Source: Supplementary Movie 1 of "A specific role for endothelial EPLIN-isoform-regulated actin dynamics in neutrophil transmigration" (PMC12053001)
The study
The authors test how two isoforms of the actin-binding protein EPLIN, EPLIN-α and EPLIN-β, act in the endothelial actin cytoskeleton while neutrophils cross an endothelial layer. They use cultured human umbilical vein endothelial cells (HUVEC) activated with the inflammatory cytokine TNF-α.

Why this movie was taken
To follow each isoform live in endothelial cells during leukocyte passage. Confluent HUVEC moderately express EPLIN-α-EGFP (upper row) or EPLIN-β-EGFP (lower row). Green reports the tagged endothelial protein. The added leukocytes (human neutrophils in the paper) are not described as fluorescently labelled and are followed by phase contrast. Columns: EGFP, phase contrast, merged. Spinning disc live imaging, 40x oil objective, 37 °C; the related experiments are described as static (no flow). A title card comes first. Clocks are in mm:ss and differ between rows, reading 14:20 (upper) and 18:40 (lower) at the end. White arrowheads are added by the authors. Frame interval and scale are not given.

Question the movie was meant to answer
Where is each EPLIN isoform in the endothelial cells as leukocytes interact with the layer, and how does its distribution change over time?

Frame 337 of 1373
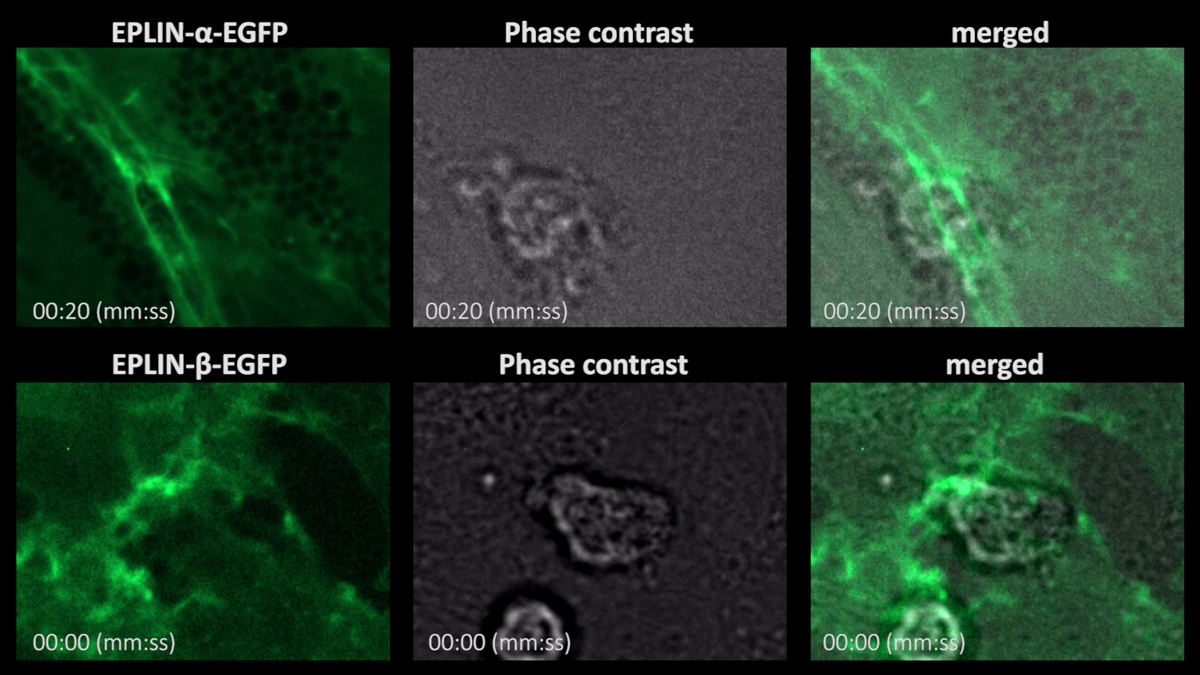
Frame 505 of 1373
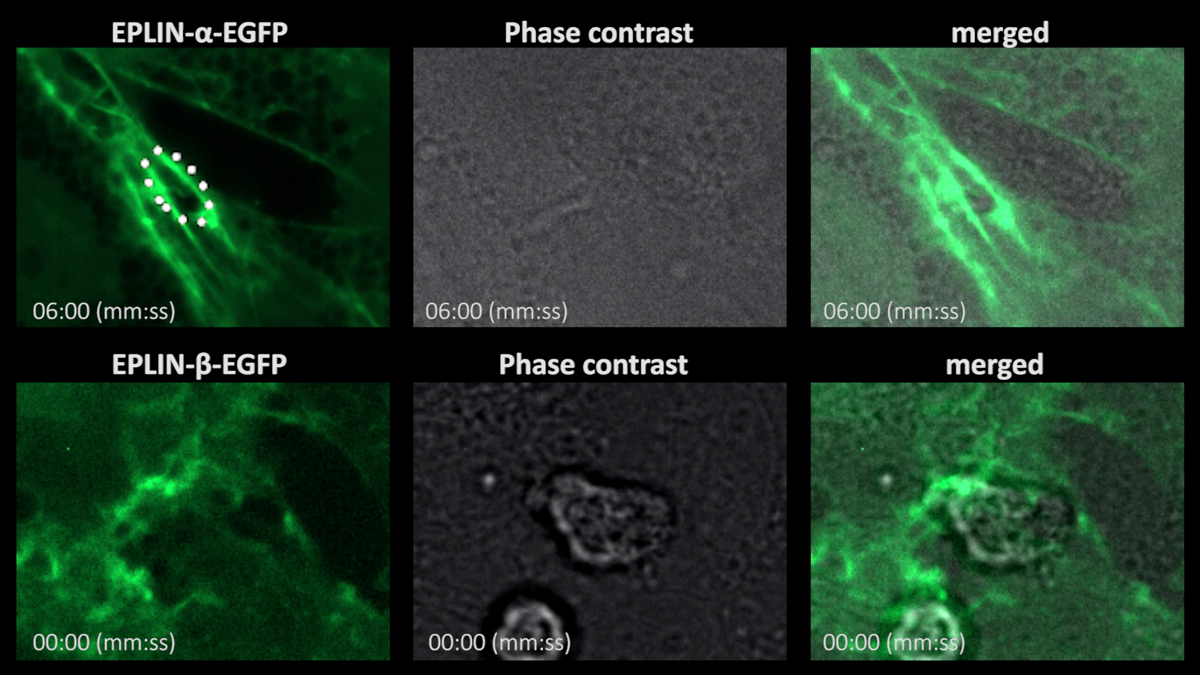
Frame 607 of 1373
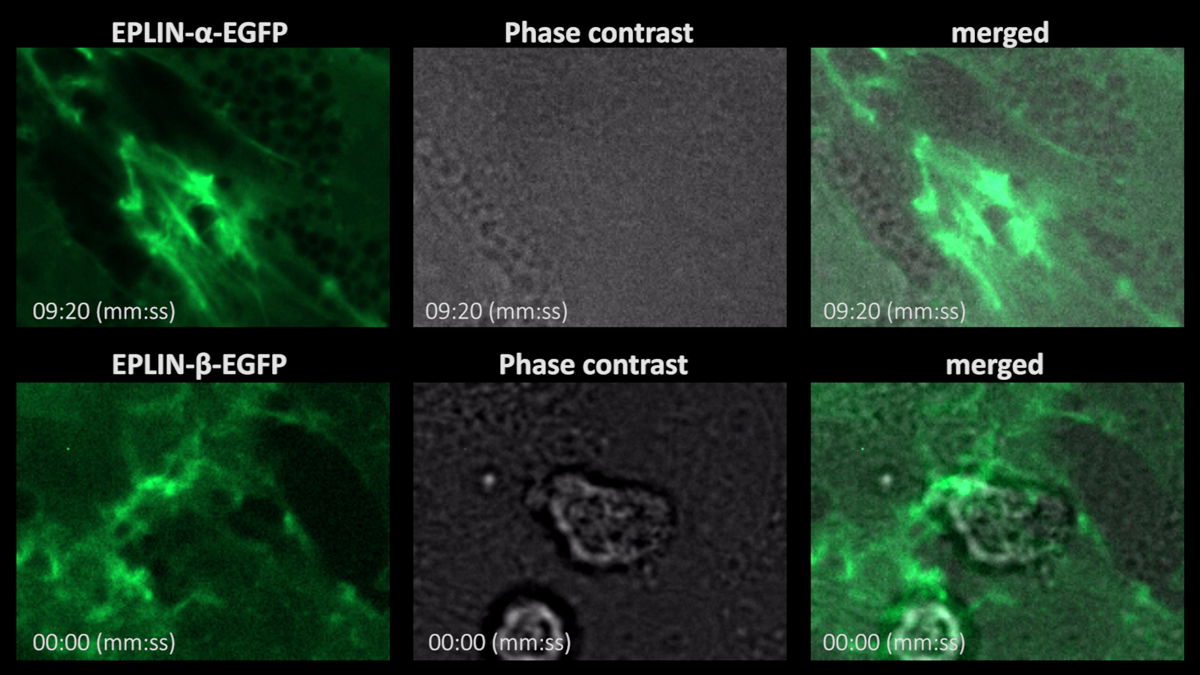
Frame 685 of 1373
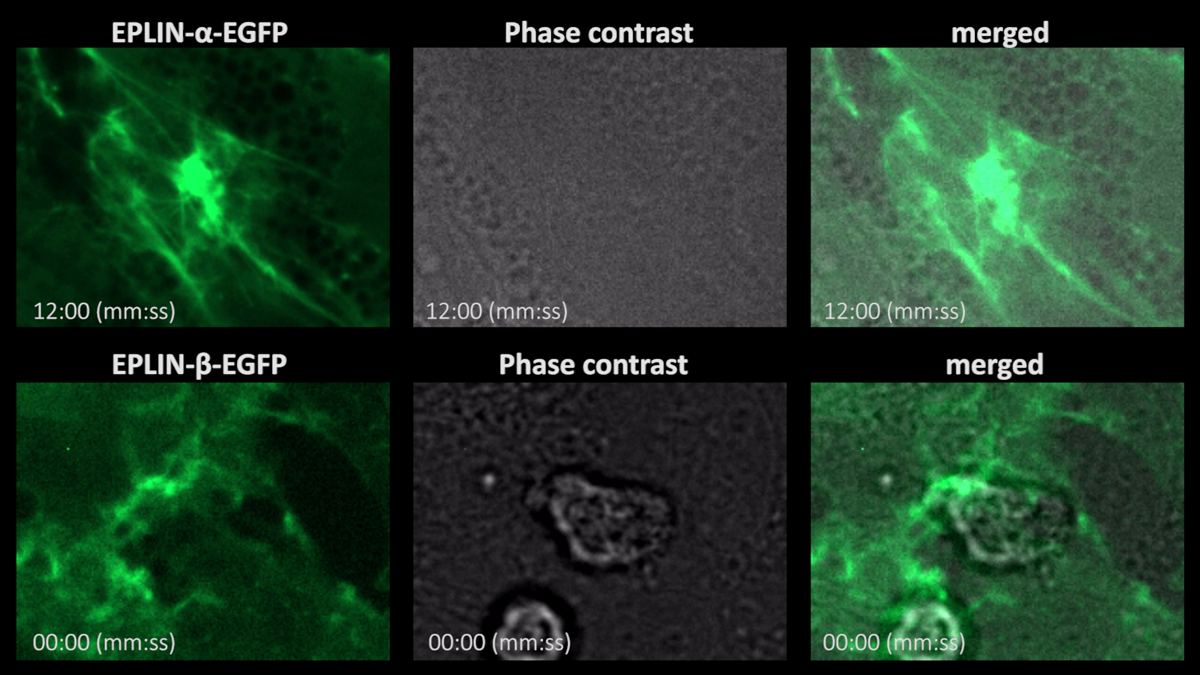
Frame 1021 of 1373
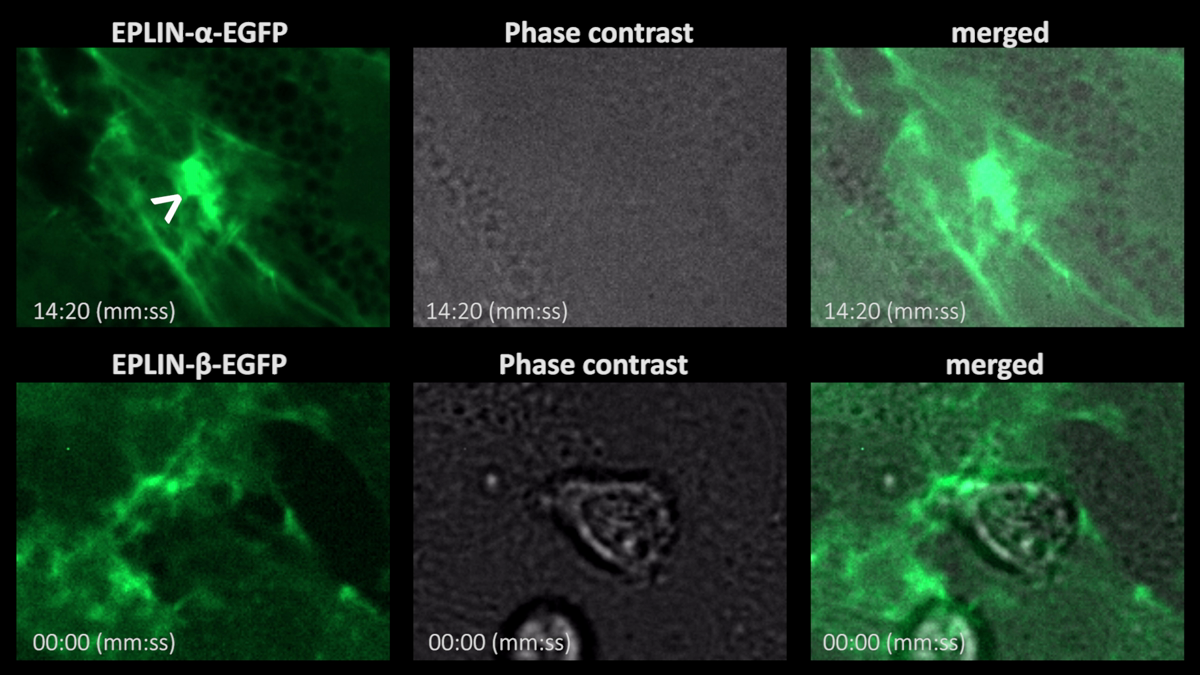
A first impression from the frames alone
EPLIN-α condenses into a star-shaped focus minutes after the pore is covered, then breaks up. The frames show an EPLIN-α rim that narrows by 06:00–07:00. Thick knots form at 09:00–09:20, a single dense focus with radiating bundles at 11:40–12:00, and a cluster of knots at 13:00. The densest state therefore comes well after the opening is filled, so a confining-ring role during passage does not explain it. Established knowledge: EPLIN crosslinks actin and restrains Arp2/3 branching. Inference: the focus could be a contractile scar, a brake that ends closure protrusions, or a collapsed remnant of the rim. It would mark a post-closure phase that follows leukocyte exit.

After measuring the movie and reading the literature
Bright actin-protein patch forms as gap closes
In the one event filmed, after a white blood cell slips under a blood-vessel lining, the protein EPLIN-α gathers into a bright patch that is densest as the small dark opening disappears and then breaks into knots, which is essentially the gap-closing step the authors already describe.

When a neutrophil squeezes through an endothelial layer, the layer must seal behind it. The first reader saw the actin-binding protein EPLIN-α condense into a star minutes after sealing and proposed a distinct post-closure phase. The movie holds one EPLIN-α passage, and no other EPLIN-α movie exists, so nothing here counts beyond one event. There is no marker for branched actin, myosin or VE-cadherin in it, and no z-stack.

The star is real. The largest bright object doubles from 10:40 to 12:00, then splits into knots. Drift is small and background sharpness stable, so gross defocus is unlikely.

The timing is wrong. A dark, EPLIN-poor hole persists after 07:00 and disappears at 11:00-11:40 by two measures. The patch grows beside it from 09:00-10:00 and peaks at 11:40-12:00, so the densest state accompanies closure instead of following it by minutes. That the hole is a physical gap is inferred. The image labelled 14:20, with the authors' arrowhead, is the 11:40 image repeated, so the star does not return. Figure and movie clocks also disagree by eye.

Some measurements weaken a simple story. Pixels above 100 grey are only 6% higher at 11:40 than at 09:00, so much of the focus may be gathered rim material. They fall by 13:00 and recover partly by 14:00, when faint dark spots return and another bright object appears along the border.

The best explanation, at about 65%, is the authors' own: an EPLIN-α-bearing protrusion covers the pore and then breaks up. Fig. 2A marks this same patch as a protrusion; Fig. 2D shows a clump with actin elsewhere; Fig. 2E, from three sites, reports colocalisation with actin peaking at closure. Movie 2 shows Arp2/3 patches at its passage site, and reviews describe one-sided closure after passage and EPLIN-α-ended protrusions. A collapsed rim remains possible. Dark areas suggest the neutrophil moved back beneath the border just before the peak.

Passage may not even be required. Fig. 5H shows similar star-like EPLIN-α foci beside gaps in overexpressing cells, with and without TNF-α, in a panel that mentions no neutrophils. This speaks against a leukocyte-specific scar, with the reservation that expression there is higher.

What is left as new is small: the break-up into knots, seen once, and the repeated frame. The distinct post-closure phase is not supported.

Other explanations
1. Rim remnant or contractile scar, 0.17 (raised). For: pixels >100 grey stay near 940-1104 from 08:40 to 12:00, so gathering of existing rim material explains much; bundles radiate. Against: regional low-level signal rises; patch grows from one side rather than ring collapse. No myosin data. 
2. General EPLIN-α foci at stimulated or tagged-protein-loaded borders, not specific to passage, 0.12. For: Fig. 5H shows very similar star or knot foci beside gaps in EPLIN-α overexpressing HUVEC, with and without TNF-α, in a panel whose legend mentions no neutrophils; EPLIN-β at moderate level with TNF-α also has a star-like bundle focus; bright object on the border at 13:40-14:00. Against: those α foci are at overexpression, the movie is stated as moderate; here place and time match the hole. Compatible with explanation by JAIL. 
3. Leukocyte crawling under the border and leaving, 0.05 as sole cause. For: dark area changes sides at 09:00-11:00. Against: patch begins earlier and background sharpness is stable. 
4. Repeat or focus artefact as source of the peak, 0.01. The 14:20 repeat is real, but 10:40-12:40 are distinct, gradually changing images. 
Separate question: EPLIN-α as a brake ending Arp2/3 protrusion is compatible with the main explanation and untested here.

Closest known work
Nearest: PMC12053001 (source, opened in passages and figures): same event, same reading as closure protrusion with later decline, and star-like foci in Fig. 5H. Left as new: only the sequence of break-up into knots in one event, and the correction that the 14:20 image is a repeat. PMC12579809 (review, opened at passages): F-actin-rich ventral lamellipodia close gaps within minutes after passage, asymmetrically; no EPLIN. PMC7815704 (opened at passages): JAIL overlap, VE-cadherin plaque, EPLIN-α blockade of Arp2/3, retraction and clustering; same order of steps, not this site. PMC4737874 (opened at passages): RhoA-driven F-actin rings confine and close pores during passage; differs in being a ring. PMC12454053 (opened at passages): TNF-α gap/JAIL cycling with p20; no EPLIN-α focus. PMC5316839 (search opening only): Arp2/3-driven actin stars in HeLa cells, shape resemblance only.

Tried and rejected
Re-formation of the star at 14:20: rejected, repeated 11:40 frame. Closure at 06:00-07:00: rejected by two independent hole measures. Gross drift or defocus: not seen. My earlier claim that a 35% rise rules out rim collapse: withdrawn in strength, since pixels >100 grey rise only 6% from 09:00 to 11:40. Border control in the same movie: lower right has only small bright objects (up to 71 px); upper left reaches 223 px at 14:00, so brightening is not exclusive to the site. Literature searches gave nothing closer than the source.

